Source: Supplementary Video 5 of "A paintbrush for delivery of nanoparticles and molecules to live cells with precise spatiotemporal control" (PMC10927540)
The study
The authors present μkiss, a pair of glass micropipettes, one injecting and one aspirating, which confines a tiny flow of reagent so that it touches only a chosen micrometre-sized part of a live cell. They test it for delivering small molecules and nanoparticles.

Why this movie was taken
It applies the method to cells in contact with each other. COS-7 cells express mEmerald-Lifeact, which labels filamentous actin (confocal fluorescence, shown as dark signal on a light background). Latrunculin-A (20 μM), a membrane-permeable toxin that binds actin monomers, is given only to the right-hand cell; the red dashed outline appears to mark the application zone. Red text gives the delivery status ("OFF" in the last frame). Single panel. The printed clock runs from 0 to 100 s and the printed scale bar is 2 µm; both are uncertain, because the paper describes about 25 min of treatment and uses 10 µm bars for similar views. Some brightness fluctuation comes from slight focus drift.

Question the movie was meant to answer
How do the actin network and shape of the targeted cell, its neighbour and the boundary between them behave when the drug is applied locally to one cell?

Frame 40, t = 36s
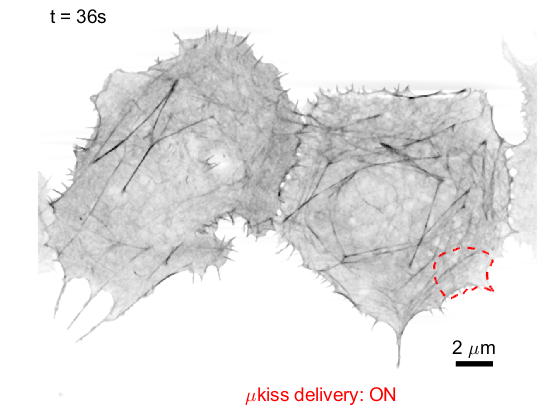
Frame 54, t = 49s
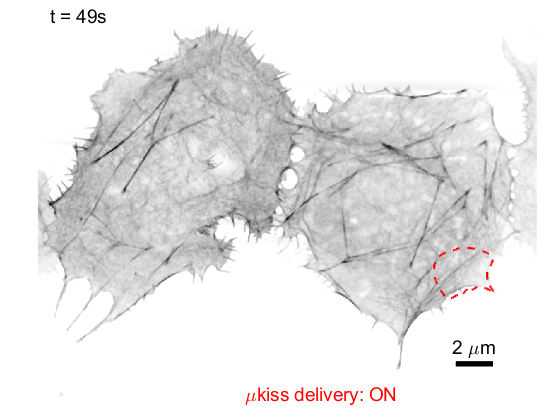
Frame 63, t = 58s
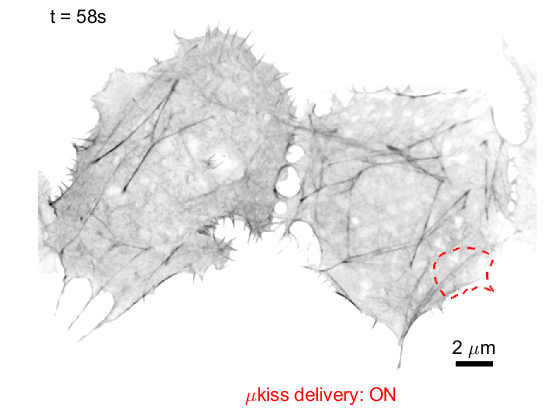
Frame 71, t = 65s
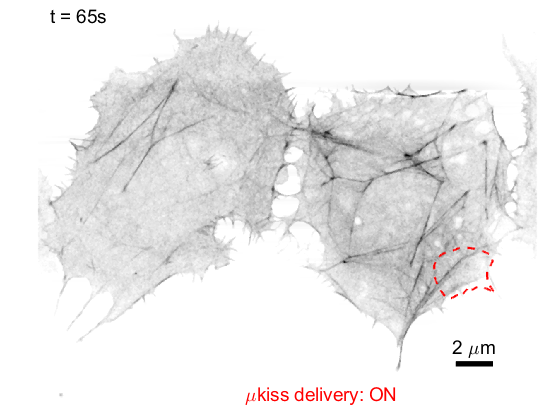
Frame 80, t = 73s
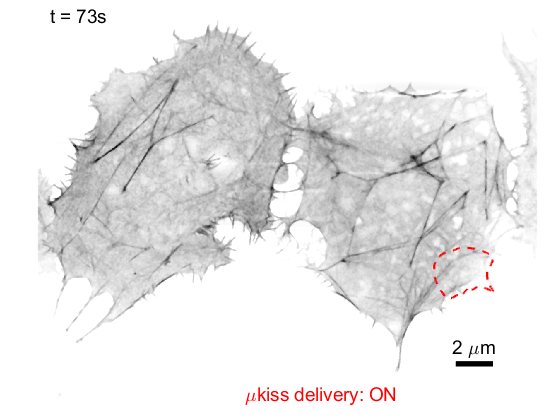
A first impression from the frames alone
The shared boundary bows into the untreated neighbour before the junction visibly opens. Frames: the junction line holds still until about 25 s, then moves steadily toward the neighbour while only small pores are present; the round holes come later (about 43-49 s) and the movement speeds up once the last upper bundle releases. Known: contacts move when the two cells' contractile pulls no longer match. Inference: the neighbour may sense and out-pull a partner whose cortex is weakening well before adhesion fails, so one cell's actin loss would be passed on as a change in force without visible actin loss in the second cell. Leakage of drug across the contact, or passive recoil, are alternatives.

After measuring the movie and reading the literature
Drugging one cell lets neighbours drag the border
In one filmed cell pair, after an actin-blocking drug was given to one cell, the border it shared with its untreated neighbour began sliding into that neighbour before obvious holes opened along it, as expected if one side of a balanced pull weakens.

What cannot be tested comes first: this is one recording of one main contact, with no vehicle-flow control, force or myosin measurement, or two-colour labelling. The motion is seen; its cause is inferred.

Two touching cells normally hold their border still because each pulls on it. Here the right-hand cell receives latrunculin-A from frame 10. The border stays nearly still until about frames 25-30, then slides into the untreated cell. All seven cleanly tracked rows agree (7 of 7; 2.5-8 px by frame 43), with most motion in the middle, so it bows; two other rows mistracked. Several small pores are visible by frames 38-42 and round holes from about frame 46. The first reader's order is right, but only 15-25% of the final displacement precedes the round holes. The late acceleration is limited to the top of the contact.

Drift does not explain it: 247 windows in the neighbour's body moved a median of 0.08 px in the same interval. The neighbour's flank is compressed, the contact moves most, and target material beside its middle and upper part is dragged along. Lower parts of the target are meanwhile retracting away, so the two processes overlap. Target recoil later widens the gap. The target's other contact shifts about 1 px net out of the target in two of four rows: suggestive, not a replicate.

The simplest explanation is lost balance: the weakened target resists less and the neighbour's ordinary pull wins (about 70%). Drug leakage is less likely, since the neighbour's free edges and fibres persist and its near-contact signal is roughly steady, but its overall signal dims more than the target's after frame 96, probably focus. Target actin falls around the same period, though focus tilt makes its timing unreliable. Active sensing by the neighbour is untested (about 12-15%).

The paper shows this without saying it. Its text describes target retraction and a gap. Fig. 5d has an unlabelled dark line sliding to the neighbour side from before the marked gap, and Supplementary Fig. 23 marks area lost by both neighbours. The principle is established: contacts drift toward a hypercontractile partner (PMC4457789), and junctions move toward the cell that pulls away (PMC4947187). What remains is a modest new case, weakening one cell, with border drift before rupture; I did not find it in ten open-literature searches. A vehicle-flow repeat, traction microscopy and a myosin-inhibited neighbour would separate unopposed pull from active response.

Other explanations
(a) Whole-field drift or focus artefact, about 2%: fiducials still. Onset follows low-signal frames 24-26, so a hidden pause could blur its exact time.
(b) Target retraction as the main driver of the early border shift, about 7%: target material beside the mid/upper contact moves toward the neighbour, opposite to recoil; but lower target regions retract at the same time. Later recoil clearly widens the gap (fibres snap away at about frames 60-66).
(c) Latrunculin reaching the neighbour, about 11%: against, near-contact/body signal stays 1.21-1.32 to frame 94, and spikes, fibres and free edges persist. For, that ratio dips from 1.32 to 1.21 over frames 2-22, is about 1.17-1.2 at frames 97-109, and the neighbour's overall signal drops to about half the target's after frame 96. Focus is a likely cause but late or very local exposure is not excluded.
(d) Target swelling or pushing outward, about 5%: would also compress the neighbour; the inward-moving target free edges argue against it.
(e) Pipette-flow drag, about 5%: the neighbour's free edges are still, and the second contact hints at the opposite direction; no vehicle control.
(f) Active mechanosensitive contraction of the neighbour: an untested addition within the main explanation, about 15%.

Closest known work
Nearest: PMC4457789 (opened, passages). Contacts of MDCK cells injected with active RhoA drift monotonously for over an hour toward the contracting cell; it states contact lines should move unless partners match. Same: contact drifts toward the stronger cell. Differs: a cell was strengthened, not weakened; no rupture.
PMC4947187 (opened, passages): endothelial focal adherens junctions displace toward the cell that pulls when pulling is unbalanced. Same principle; different cell type and cause.
PMC10511242 (opened, passages): optogenetic RhoA in one cell of a doublet; the receiver responds actively. Opposite perturbation.
PMC5309899 (opened, passages): optogenetic raising or lowering of contractility changes intercellular tension; no border bowing after actin loss in the passages read.
PMC10927540 (source): plots the motion without describing it.
Left as new: only the description that, in this one pair, weakening one cell shifts the border before rupture. Not found in 10 searches of the open literature; paywalled work was not searched.

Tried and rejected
Matching the whole junction to its starting appearance lost correlation after about frame 50; replaced by row ridge tracking and chained PIV. Excluded as mistracked: main-contact rows 130 (onset) and 185. Second contact: row 210 failed, row 183 noisy and near zero until frame 55; threshold edges found only at two pores, and pore centroids were too noisy and inconsistent in the dim third cell, giving no support. No conversion to real seconds or µm: movie clock, Fig. 5 times and scale bars disagree. Videos 3 and 4 have no usable contact.

